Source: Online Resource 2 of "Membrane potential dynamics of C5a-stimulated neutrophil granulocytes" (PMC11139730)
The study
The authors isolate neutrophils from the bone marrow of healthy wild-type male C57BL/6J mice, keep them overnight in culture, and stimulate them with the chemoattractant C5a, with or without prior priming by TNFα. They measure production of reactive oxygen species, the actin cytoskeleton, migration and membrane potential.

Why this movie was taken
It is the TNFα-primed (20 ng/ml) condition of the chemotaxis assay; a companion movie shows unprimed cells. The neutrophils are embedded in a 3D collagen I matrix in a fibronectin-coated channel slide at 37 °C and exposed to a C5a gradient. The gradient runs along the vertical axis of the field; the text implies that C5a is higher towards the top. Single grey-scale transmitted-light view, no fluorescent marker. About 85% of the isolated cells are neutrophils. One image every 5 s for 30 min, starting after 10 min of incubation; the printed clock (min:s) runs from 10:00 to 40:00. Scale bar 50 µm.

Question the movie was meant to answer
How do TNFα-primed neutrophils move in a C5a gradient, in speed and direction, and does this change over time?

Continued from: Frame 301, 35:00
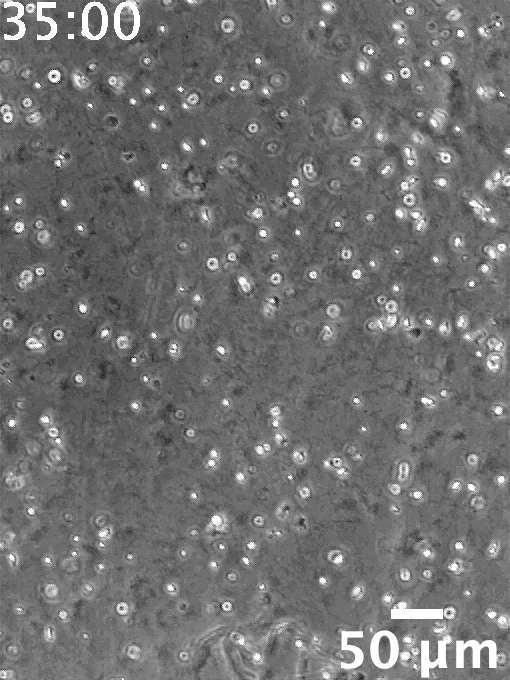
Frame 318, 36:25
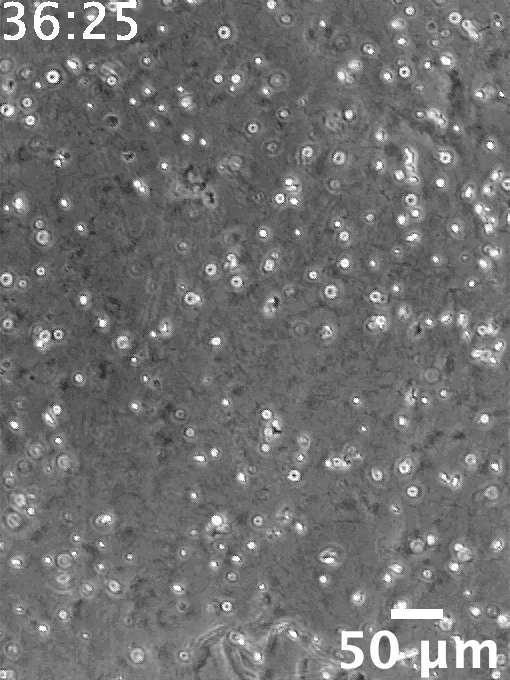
Upward movement toward the presumed C5a source now clearly dominates among the cells I could follow, strengthening the previous interval's picture: the primed neutrophils still read the gradient and have not slowed. In the right-centre, three well-separated round cells climb almost straight by about 17–19 µm (12–13 µm/min), and two others climb while leaning left. Left of mid-field, another rises about 23 µm. I found no comparably long descent here. Shared alignment among cells not touching favours an external cue, although collagen guidance remains possible.

Lateral steering still differs. The fastest cell crawls about 25 µm right and up (18 µm/min), slowing as it reaches a small stationary group, while a cell above it goes about 17 µm left, mostly across the gradient. One neutrophil hardly moves for about 30–40 s, blurs and loses its round outline, then crawls obliquely up and left and rounds again, probably after rebuilding its front or squeezing through a pore. Many compact cells remain immobile, without build-up near the source.

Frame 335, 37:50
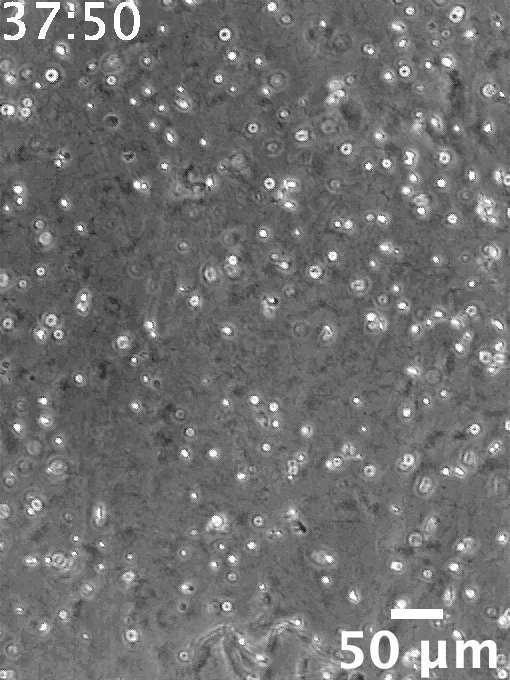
The primed neutrophils still crawl at about 12–17 µm/min after 37 min, and upward movement toward the presumed C5a source continues, now again often leaning left. Above mid-field, one round cell climbs obliquely left about 24 µm, and one leaves a small cluster for about 18 µm the same way. Well apart from them, three others climb almost straight by about 17–21 µm. Sustained pace and bias argue against exhaustion or complete C5aR1 desensitisation.

Steering remains adjustable. One cell first climbs, then turns left, about 20 µm in all. Two neighbours crawl left across the gradient; the faster covers about 27 µm (19 µm/min), passes beneath the other, then veers downward. Probably a lateral Rac-driven protrusion takes over as front, or a pore deflects the cell.

Near the top, one neutrophil climbs about 22 µm to meet another descending toward it; LTB4 or chance would fit. Many compact cells stay put, without build-up near the source.

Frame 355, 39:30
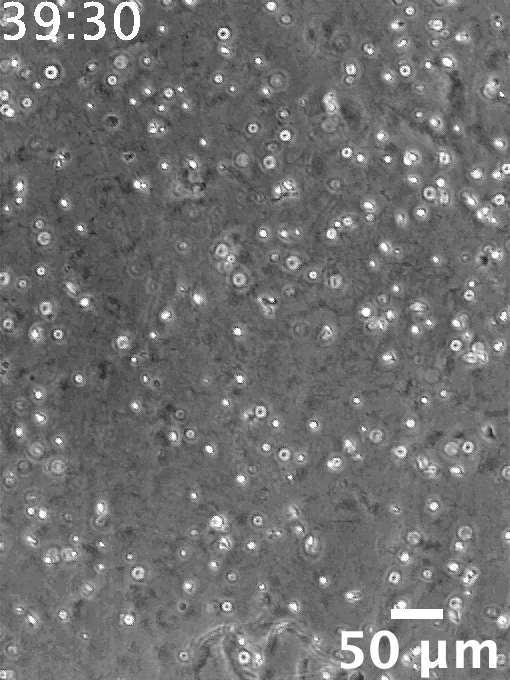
The primed neutrophils are still crawling at about 12–14 µm/min near the end of the recording, with no visible slowing, so their actomyosin motor has been sustained for half an hour. Right of mid-field, two well-separated round cells climb almost straight toward the presumed C5a source by about 21–22 µm, one until it reaches a stationary pair. A third waits about 15 s, then climbs about 21 µm, leaning left. I could follow no equally long descent there.

The leftward cue persists alongside this. Nearby, one outline opens into an immobile cell and one crawling about 23 µm left, and two others go about 17–22 µm left, almost straight across the gradient. Left of mid-field, however, a cell leaves an immobile neighbour for about 19 µm right and up. C5a therefore probably biases headings, while pores and existing front–rear polarity set each path. Many compact cells stay put, without build-up near the source.

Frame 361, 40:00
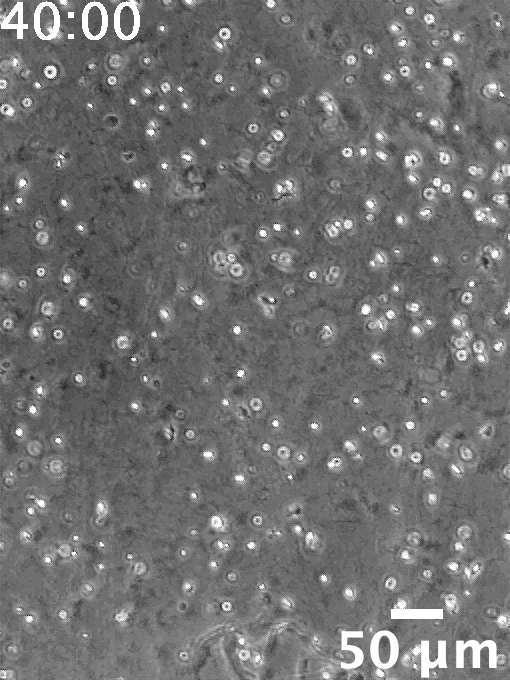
The primed neutrophils are still crawling as the recording ends, mostly toward the presumed C5a source, leftward, or both. In 30 s, two separated cells left of mid-field and near the centre climb about 10–11 µm, one joining a stationary group. Others go about 7–9 µm up and left, and one below the right-hand clusters goes about 9 µm straight left. These correspond to roughly 13–22 µm/min, but short bursts exaggerate sustained speed. One lower cell descends about 7 µm, and a tight group on the right opens as one member moves left and down, so local polarity or pores still override the shared bias.

Over the half hour, motile primed cells keep their pace (median near 11 µm/min over 30 s), and their upward bias strengthens: the share of path length converted into climb grows from about 0.26 in the first ten minutes to 0.39 in the last ten. This suggests C5aR1 signalling still steers a working actomyosin motor. Unprimed cells in the companion movie lean left too, in a different gel, so a C5a gradient tilted relative to the field explains the lean better than fibres in this gel. Many cells never visibly engage.

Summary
C5a acting on C5aR1 is known to bias Rac-driven protrusion toward higher ligand while myosin contracts the rear, letting neutrophils squeeze amoeboid-like through collagen. Here the TNFα-primed population stayed split. Many small, compact cells held the same positions from 10:00 to 40:00, while a motile subset was crawling by 12:05 and still crawling at the end, mostly at 8–14 µm/min over 30 s. Round cells often moved as well as elongated ones.

Steering was loose but biased throughout. In every interval about 60–80% of moves rose toward the presumed C5a source and about 55–70% went left, and the upward share grew late. Around that bias, touching neighbours often parted in different directions. Movement came in bursts: cells paused for 15–60 s, then set off again, probably after rebuilding a front or passing a tight pore. No build-up appeared toward the top, but this says little about bias: in a related mouse-neutrophil assay the attractant sits in a chamber beside the gel (PMC7506047), so the source probably lies outside the field and climbers can leave as others enter.

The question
Motile primed neutrophils crawl at a median of about 11 µm/min, with bursts near 20, and do not slow between 10:00 and 40:00. Their mean heading is up and to the left. The share of path length converted into climb rises from about 0.26 in the first ten minutes to 0.39 in the last ten; it is weakest in the interval ending at 17:15 (0.15) and strongest in that ending at 36:25 (0.47). Steering therefore improves while speed stays the same, perhaps as the gradient establishes itself.

The unprimed companion movie, measured the same way, shows slightly faster moves (about 11.4 rising to 12.6 µm/min) and tighter steering (0.45 rising to 0.53), and a larger share of tracked steps is motile (about 30% against 22%). Among cells followed for at least 5 min that netted over 20 µm, 92% of unprimed but 79% of primed cells ended higher. Priming therefore appears to weaken steering more than speed. This compares one movie per condition; the gradient is invisible, motion in depth is missed, and cell density or gel could differ.

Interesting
1. The leftward lean is shared by both movies: the mean heading lies about 25–45° left of vertical here and about 30° in the unprimed gel. Moves opposite to the up-left heading are rare, whereas aligned fibres should let cells crawl both ways. A C5a gradient tilted relative to the field is therefore likelier than aligned collagen. I am sure of the lean, fairly sure of this reading. Test: image a fluorescent tracer and collagen by reflection microscopy, then reverse the gradient.

2. Motility is divided. Nearly 70 objects stay within 4 µm for the whole half hour, and one round cell near the upper left creeps only about 13 µm in that time. Static cells may be dead, unresponsive or non-neutrophils; the creeper could be another leukocyte. The classes are certain, their identity unknown. Test: track with live Ly6G, viability and C5aR1 labels.

3. Movers often pause at stationary cells, then leave (20:20, 31:50), but movers 10–30 µm from a stationary cell head toward it no more often than chance predicts. Contact, pores or overlap in depth explain the pauses better than attraction such as LTB4 released by the stationary cells; signals between moving cells remain possible. Test: 3D tracking with LTB4-receptor blockade and an F-actin reporter.

